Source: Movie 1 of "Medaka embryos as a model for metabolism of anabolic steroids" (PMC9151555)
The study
The authors expose medaka (Oryzias latipes) embryos to the anabolic steroid metandienone, analyse the medium for its metabolites by mass spectrometry, and score development, circulation and heart beat as in the fish embryo toxicity test.

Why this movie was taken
It is the solvent control for the movie of a metandienone-exposed embryo. By file order and frontal view this is the embryo in 0.1% DMSO without steroid, 8 days post fertilization, reared at 26 °C; the frames carry no label, so the treatment is not certain. One living embryo, still in its egg, is seen from the front, in a single greyscale panel. The embryo's right side is on the left of the picture; the caption places the ventricle on that side. Imaging was on a Leica stereo microscope, probably the F205FA with Rottermann contrast; no fluorescent marker is described. Frame interval and scale are not stated; about half of the 636 frames are repeats.

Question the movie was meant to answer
What do the heart and blood circulation look like, and how do they move, in an embryo of this age kept without the steroid?

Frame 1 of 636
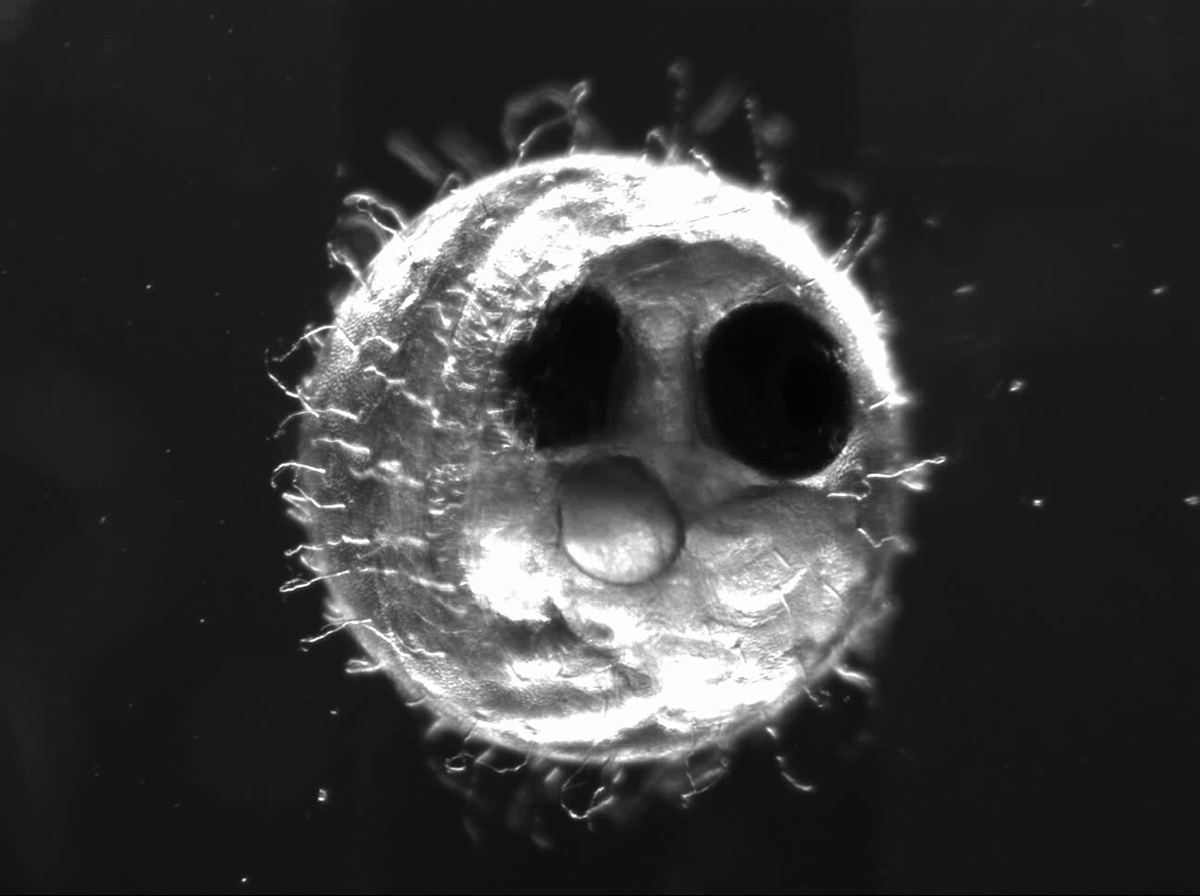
This is a near-hatching medaka embryo, still enclosed in its chorion and supplied by its own beating heart and yolk circulation. In medaka, yolk veins return blood to the sinus venosus. The atrium then fills the ventricle, which ejects blood through the bulbus arteriosus toward the gill arches, head and trunk. At this age blood flow distributes yolk nutrients and carries gases exchanged across thin embryonic surfaces, while the gills take over gradually. The movie provides a baseline of chamber movement and flow, probably with 0.1% DMSO alone, against which metandienone effects on the heart could be judged.

The embryo looks well advanced: both retinas are so heavily pigmented that they appear black, the forebrain and snout lie between them, and a long segmented flank, probably trunk and tail, curls along its right side. Attaching filaments and short villi stud the intact chorion. The smooth, sharply bounded sphere beneath the head is most likely the yolk's oil droplet, not a heart chamber, though only rhythmic change in its outline would exclude that. The ventricle should lie on the embryo's right, below the head, but I cannot delimit it securely here. A single frame shows neither heartbeat nor blood flow.

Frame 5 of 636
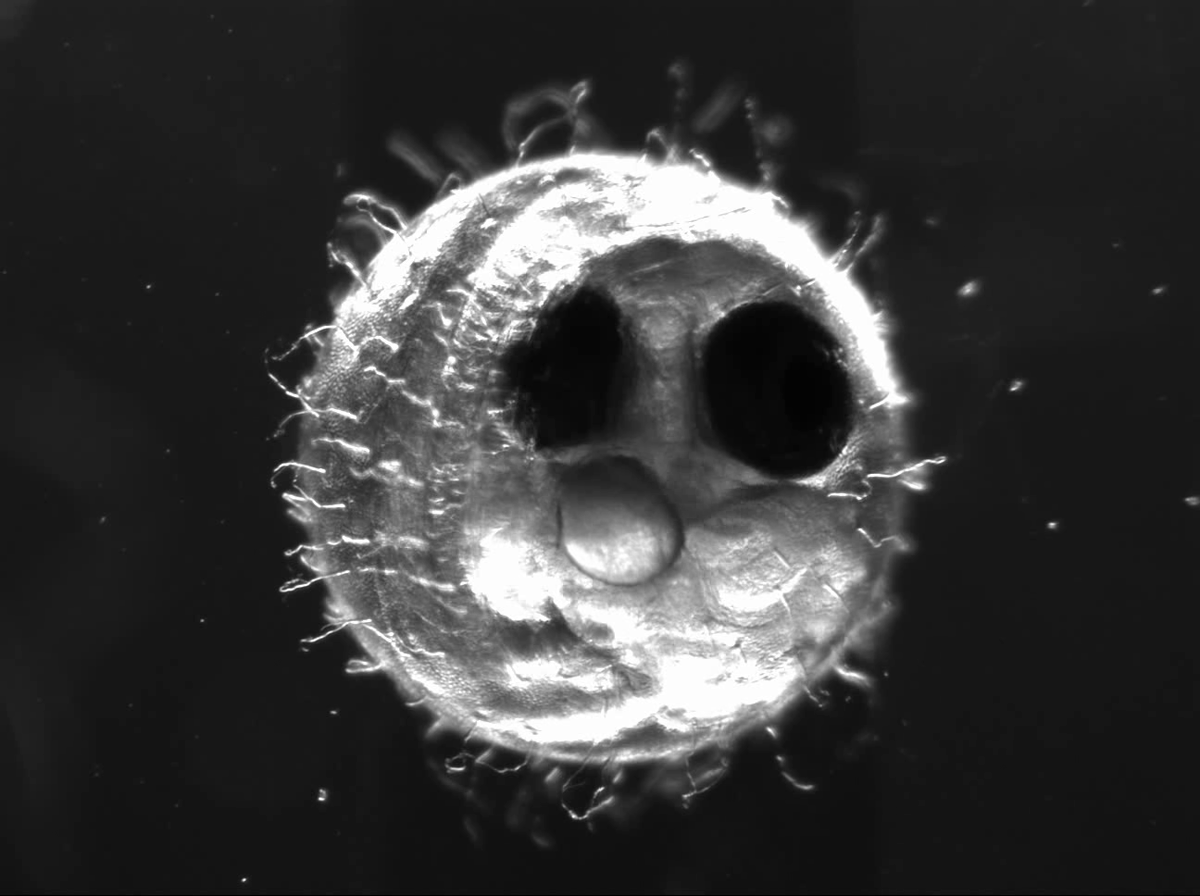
The heart is beating in the narrow space between the underside of the head and the yolk, and blood has probably just passed from atrium to ventricle. Beside the oil droplet and below the embryo's left eye, tissue is dark and blurs the edge of the yolk while the midline is pale. By the end that tissue has paled, the edge stands out as an arched fold, and a shadow has filled the midline close to the snout. The eyes, flank and chorion stay still, so this is local movement and not a twitch of the whole body. With the ventricle on the embryo's right, the left-sided region fits an atrium emptying and the region nearer the midline a ventricle filling. A rocking heart wall could give the same shading.

The first image was taken well before the next one, to judge by a jump of drifting debris outside the egg, so the change after it is not one continuous movement. The smooth sphere keeps its outline while its neighbours change, which supports reading it as an oil droplet and not a contracting chamber. I cannot yet give a heart rate.

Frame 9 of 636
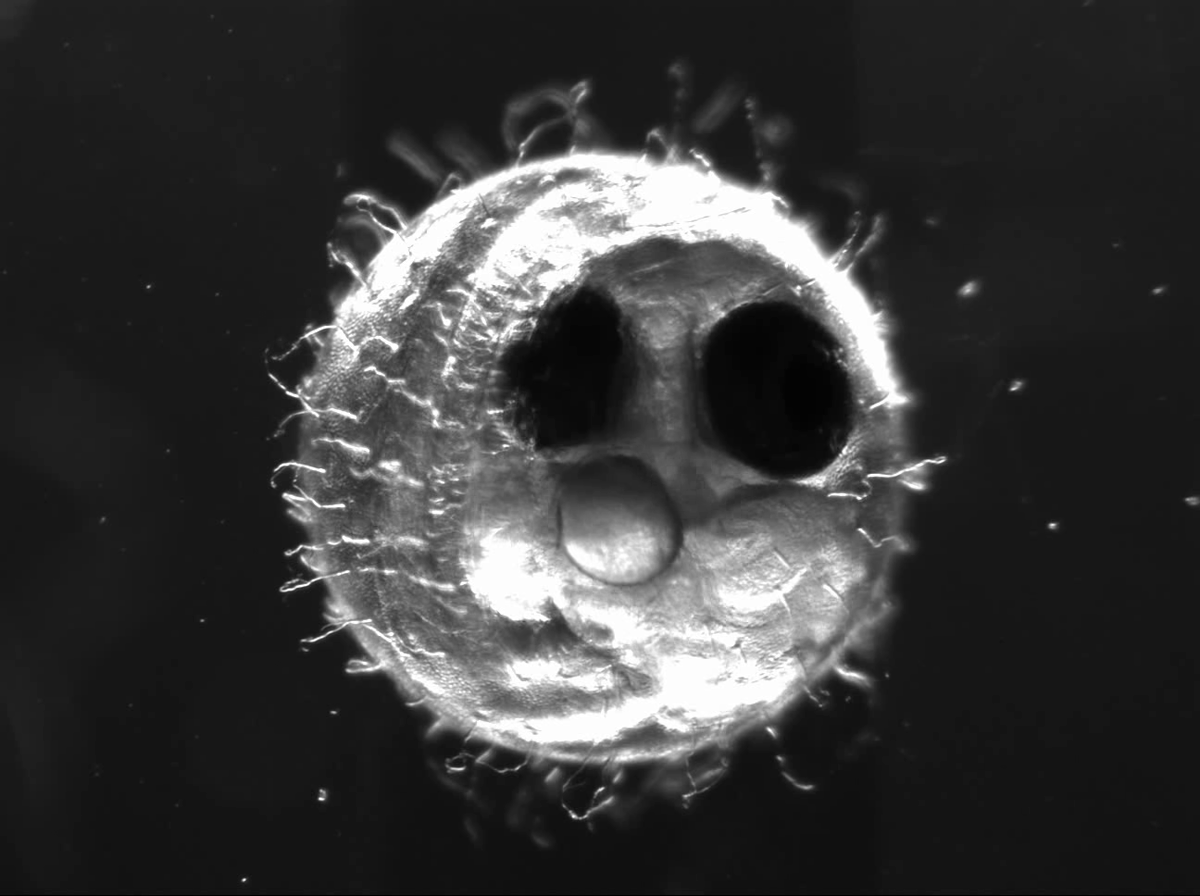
The ventricle is probably full and on the verge of contracting. The shadow between the snout and the oil droplet stays dark and draws together into a compact wedge, while the tissue just below the left eye remains pale. The head, eyes and flank hold still, so the motion is internal. Haemoglobin-rich blood can darken a chamber in this light, so blood that left the atrium on the embryo's left would now be held nearer the midline. The wedge pulls back from the snout toward the droplet by the end, which would fit the start of ventricular contraction, although a chamber wall tilting could shift the shadow in the same way.

The arched fold beside the droplet is clearest now, when the left-sided chamber is pale. It looks like the yolk or pericardial boundary, uncovered as that chamber shrinks, and not like the wall of a contracting chamber. A full beat cannot yet be timed.

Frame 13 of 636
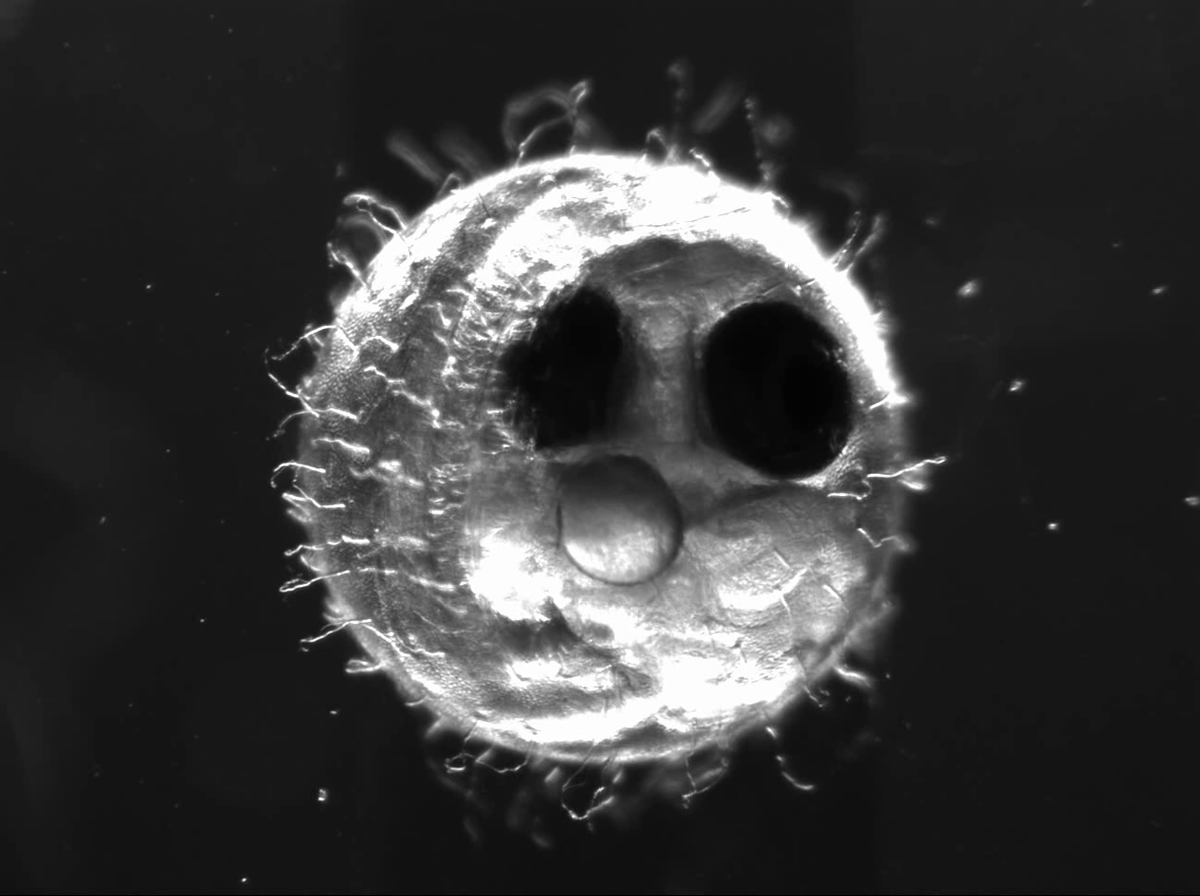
The ventricle is probably ejecting its blood, while the atrium on the embryo's left begins to refill. The dark wedge between snout and oil droplet shrinks away from the snout over two images and the upper part turns pale, leaving a small rounded shadow beside the droplet. Shading starts to return along the arched fold below the left eye, the area that had paled earlier. This reversal, with the head, eyes and flank still, is what a rhythmically beating organ would produce, and it argues against a one-way drift of tissue.

The two regions now exchange shading in the opposite sense to before, the midline clearing while the left side darkens. That suits a ventricle in systole beside an atrium in diastole, filled by venous return. A heart rocking back as it relaxes would look much the same. The outlet toward the bulbus arteriosus is not visible, so ejection is inferred from the chamber paling and not from blood seen leaving. A beat has not yet been timed.

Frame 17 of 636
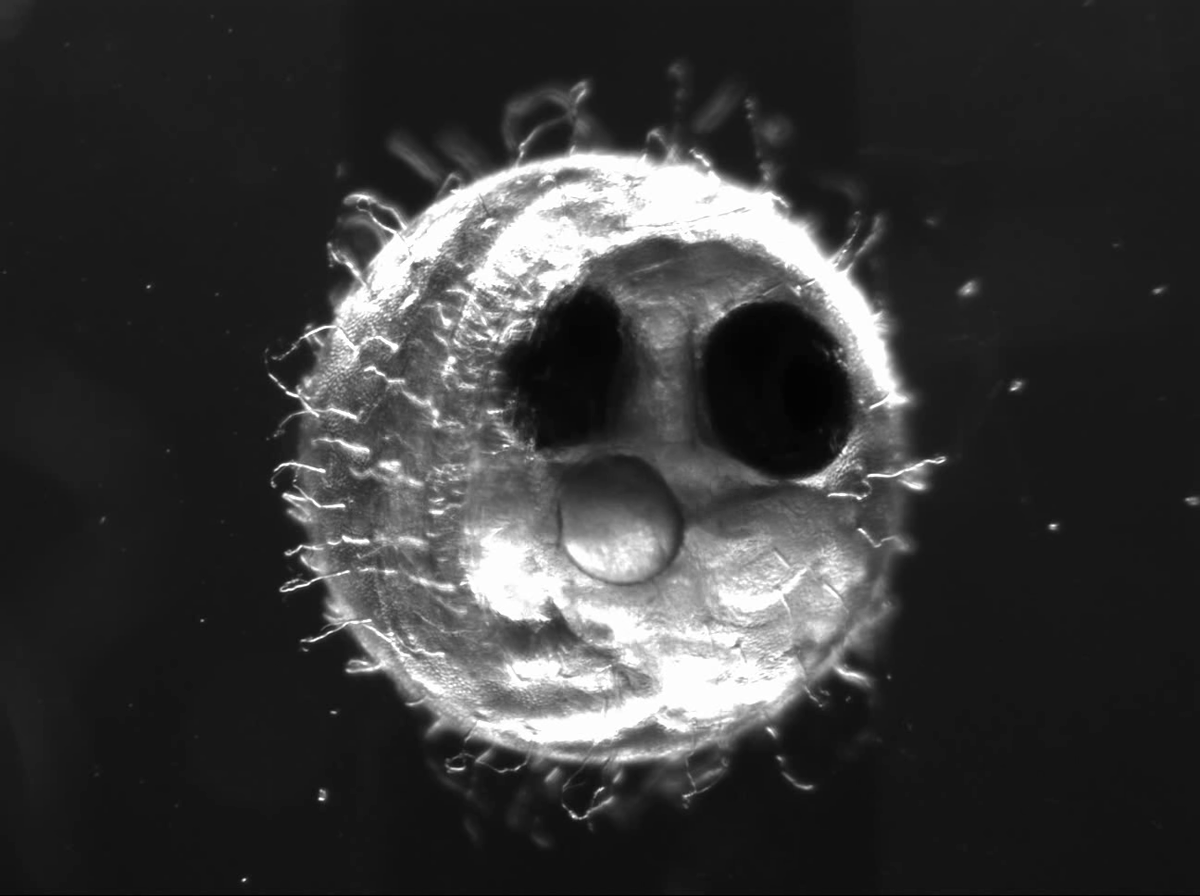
The heart has probably stayed in the filling part of its cycle, with the atrium on the embryo's left taking in venous return before another contraction. The shading below the left eye deepens gradually along the arched fold, and the fold's upper edge becomes softer by the end as the dark tissue spreads over it. The midline near the snout stays pale, with only a small rounded shadow left beside the droplet, as a ventricle would look after emptying.

This slow darkening after a quicker clearing would suit passive filling from the yolk veins, but a chamber wall moving toward the viewer could also soften the edge. The edge changes along with the shading, so the fold is probably yolk surface or pericardium that the swelling atrium covers, and is less of a fixed frame than it first seemed. The ventricle's next filling has not yet begun, so the order of the chambers rests so far on a single exchange.

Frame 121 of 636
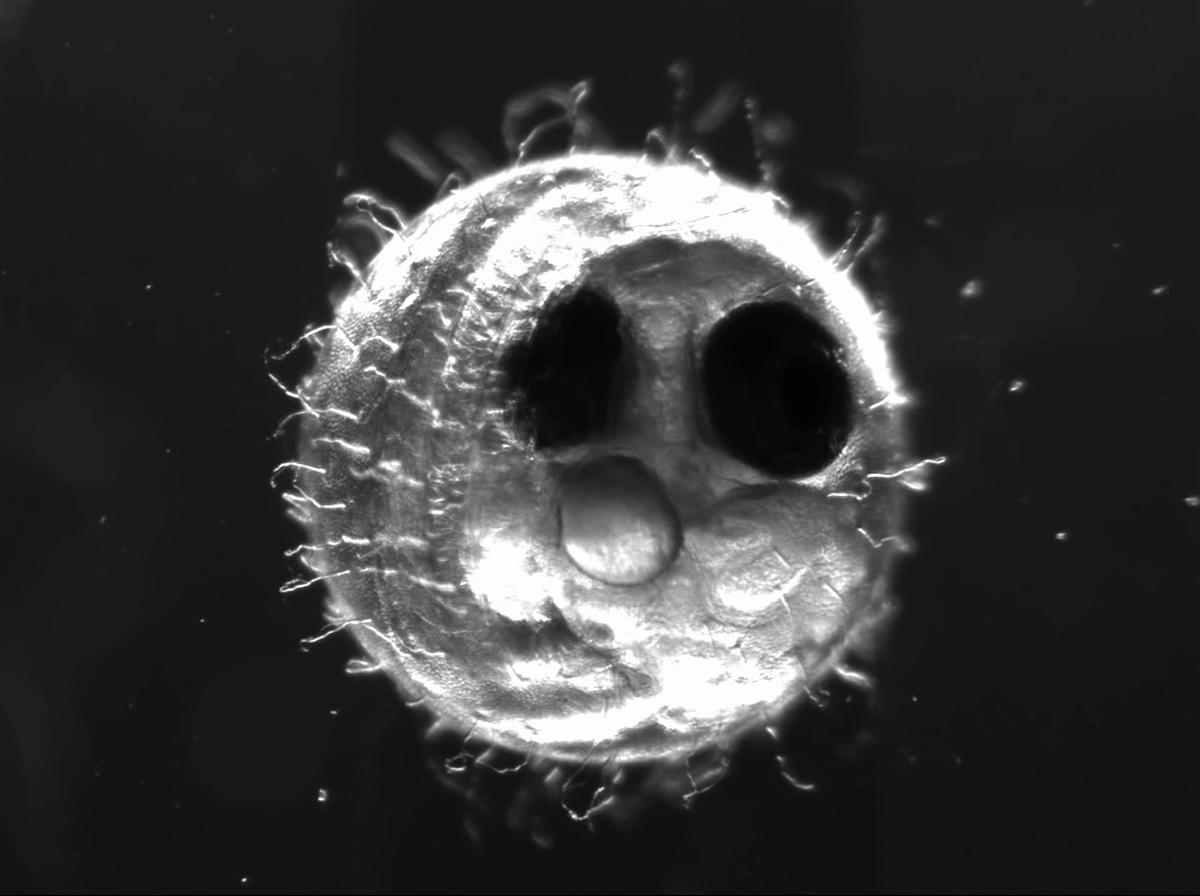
The heart has kept one rhythm through several more beats, and blood is visibly circulating. Each time, dark tissue below the left eye pales just as the shadow between snout and oil droplet appears; the midline then clears while the left side slowly darkens again. The cycle takes about 16 movie frames, roughly eight distinct images given the repeats. This repeated order makes an atrium on the embryo's left emptying into a ventricle nearer the midline the most likely reading, though a rocking wall could contribute. Pacemaker cells near the sinus venosus normally set such a rhythm.

Blood cells stream through a wide, curved vessel on the yolk surface below the left eye. They all run one way, toward the tissue under the arched fold, so this is a yolk vein delivering blood to the inflow side of the heart. In one beat they cover about four fifths of an eye's width. Head, eyes and flank hold position, and I see no obvious swelling of the pericardium or lasting pooled blood. Without the frame interval none of this gives a heart rate.

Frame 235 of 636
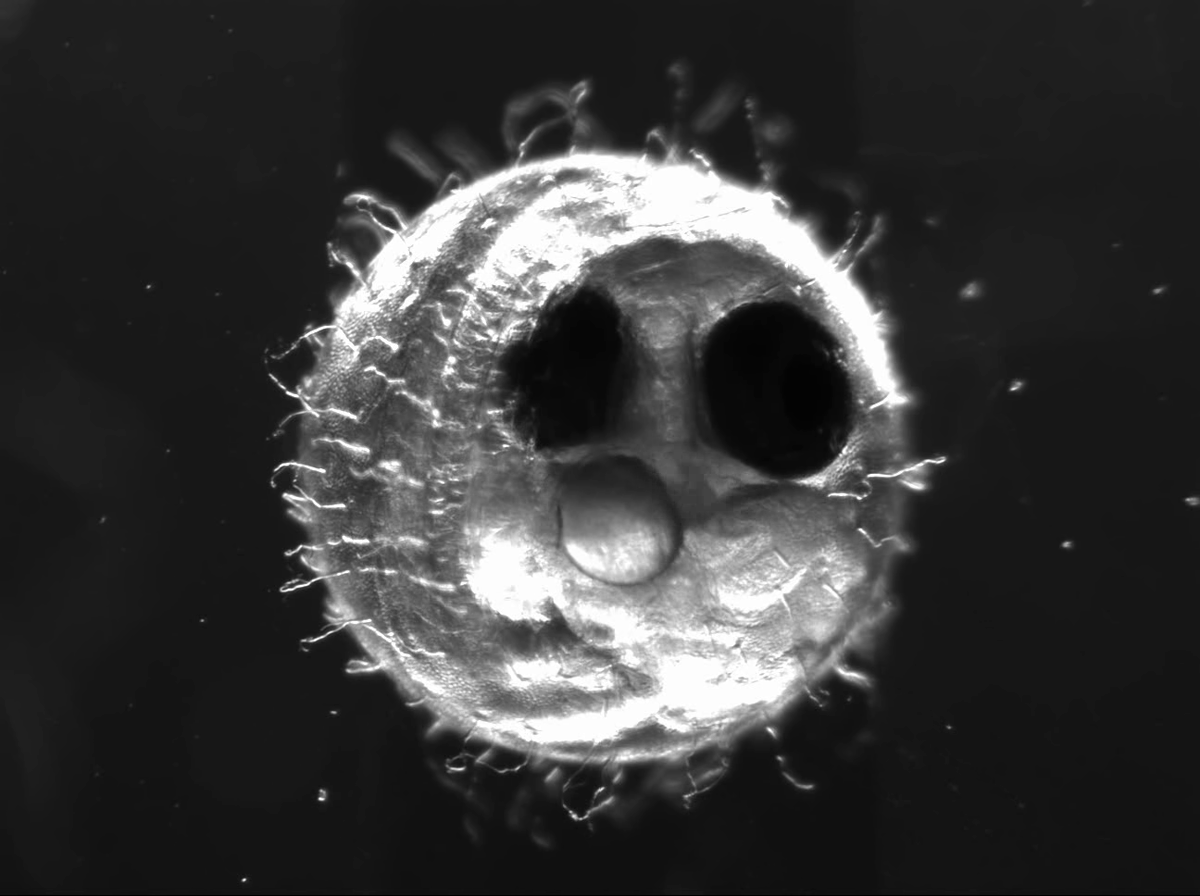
The heart has kept its rhythm and its chamber order through several more beats, so the embryo's circulation is probably in a steady state. Dark tissue below the left eye pales within about two images as the midline shadow appears, as an atrium contracting into the ventricle would make it. The midline shadow then contracts into a compact wedge and clears. The beat still takes about 16 movie frames and has neither slowed nor quickened noticeably.

Downstream of the heart, blood cells run along a straight vessel deep in the curled flank, parallel to the body axis and probably toward the tail. Their streaks can be followed while the ventricle fills but lose coherence when it empties, as expected if each ejection speeds the blood beyond what these images can track. That makes the vessel probably the aorta or its tail continuation. The yolk vein still carries cells toward the heart at the earlier pace. No blood visibly accumulates on the inflow side and the pericardial region does not swell, so output is keeping up well enough to avoid obvious congestion. Contractile force cannot be judged.

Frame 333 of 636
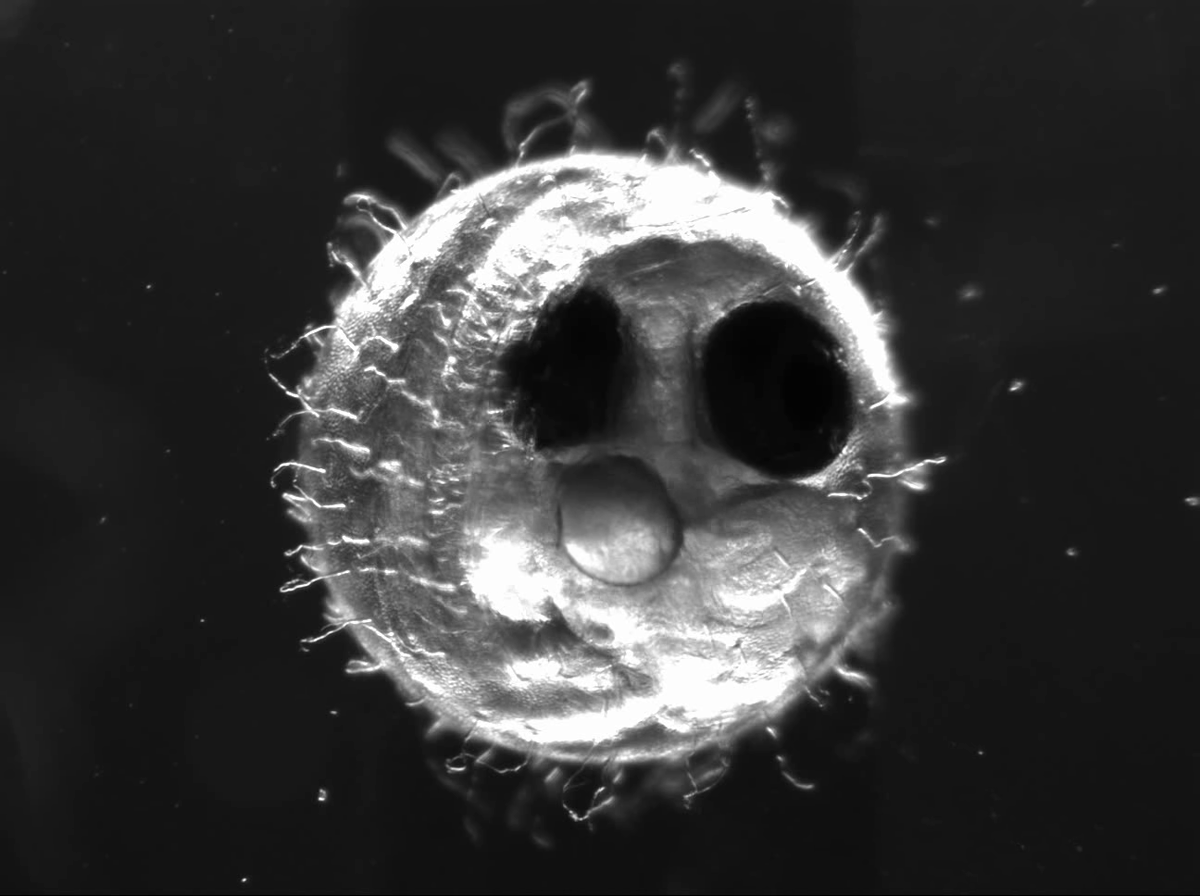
The heart is still pumping in the same rhythm after several more beats, with no sign of fatigue, arrest or backed-up blood. The shadow between snout and oil droplet appears abruptly, within about two images, at the moment the tissue along the arched fold pales. It holds, then clears more gradually over about three. The left-sided tissue does the reverse, darkening slowly and paling fast. An atrium that fills passively from the veins and empties by contraction, and a ventricle loaded quickly by that contraction, would produce this pair of asymmetries, so they strengthen the two-chamber reading. A heart wall that snaps one way and relaxes back could imitate part of it.

Blood also perfuses the flank segment by segment. Single cells creep along a thin vessel on the outer, dorsal side of the curled body, then turn into vessels between the muscle segments and run inward to the large axial vessels. Cells move in a file there, far more slowly than in the yolk vein, as expected for narrow channels. These are probably intersegmental veins draining the dorsal side. The pericardial region has not swollen, and the embryo has not twitched or turned.

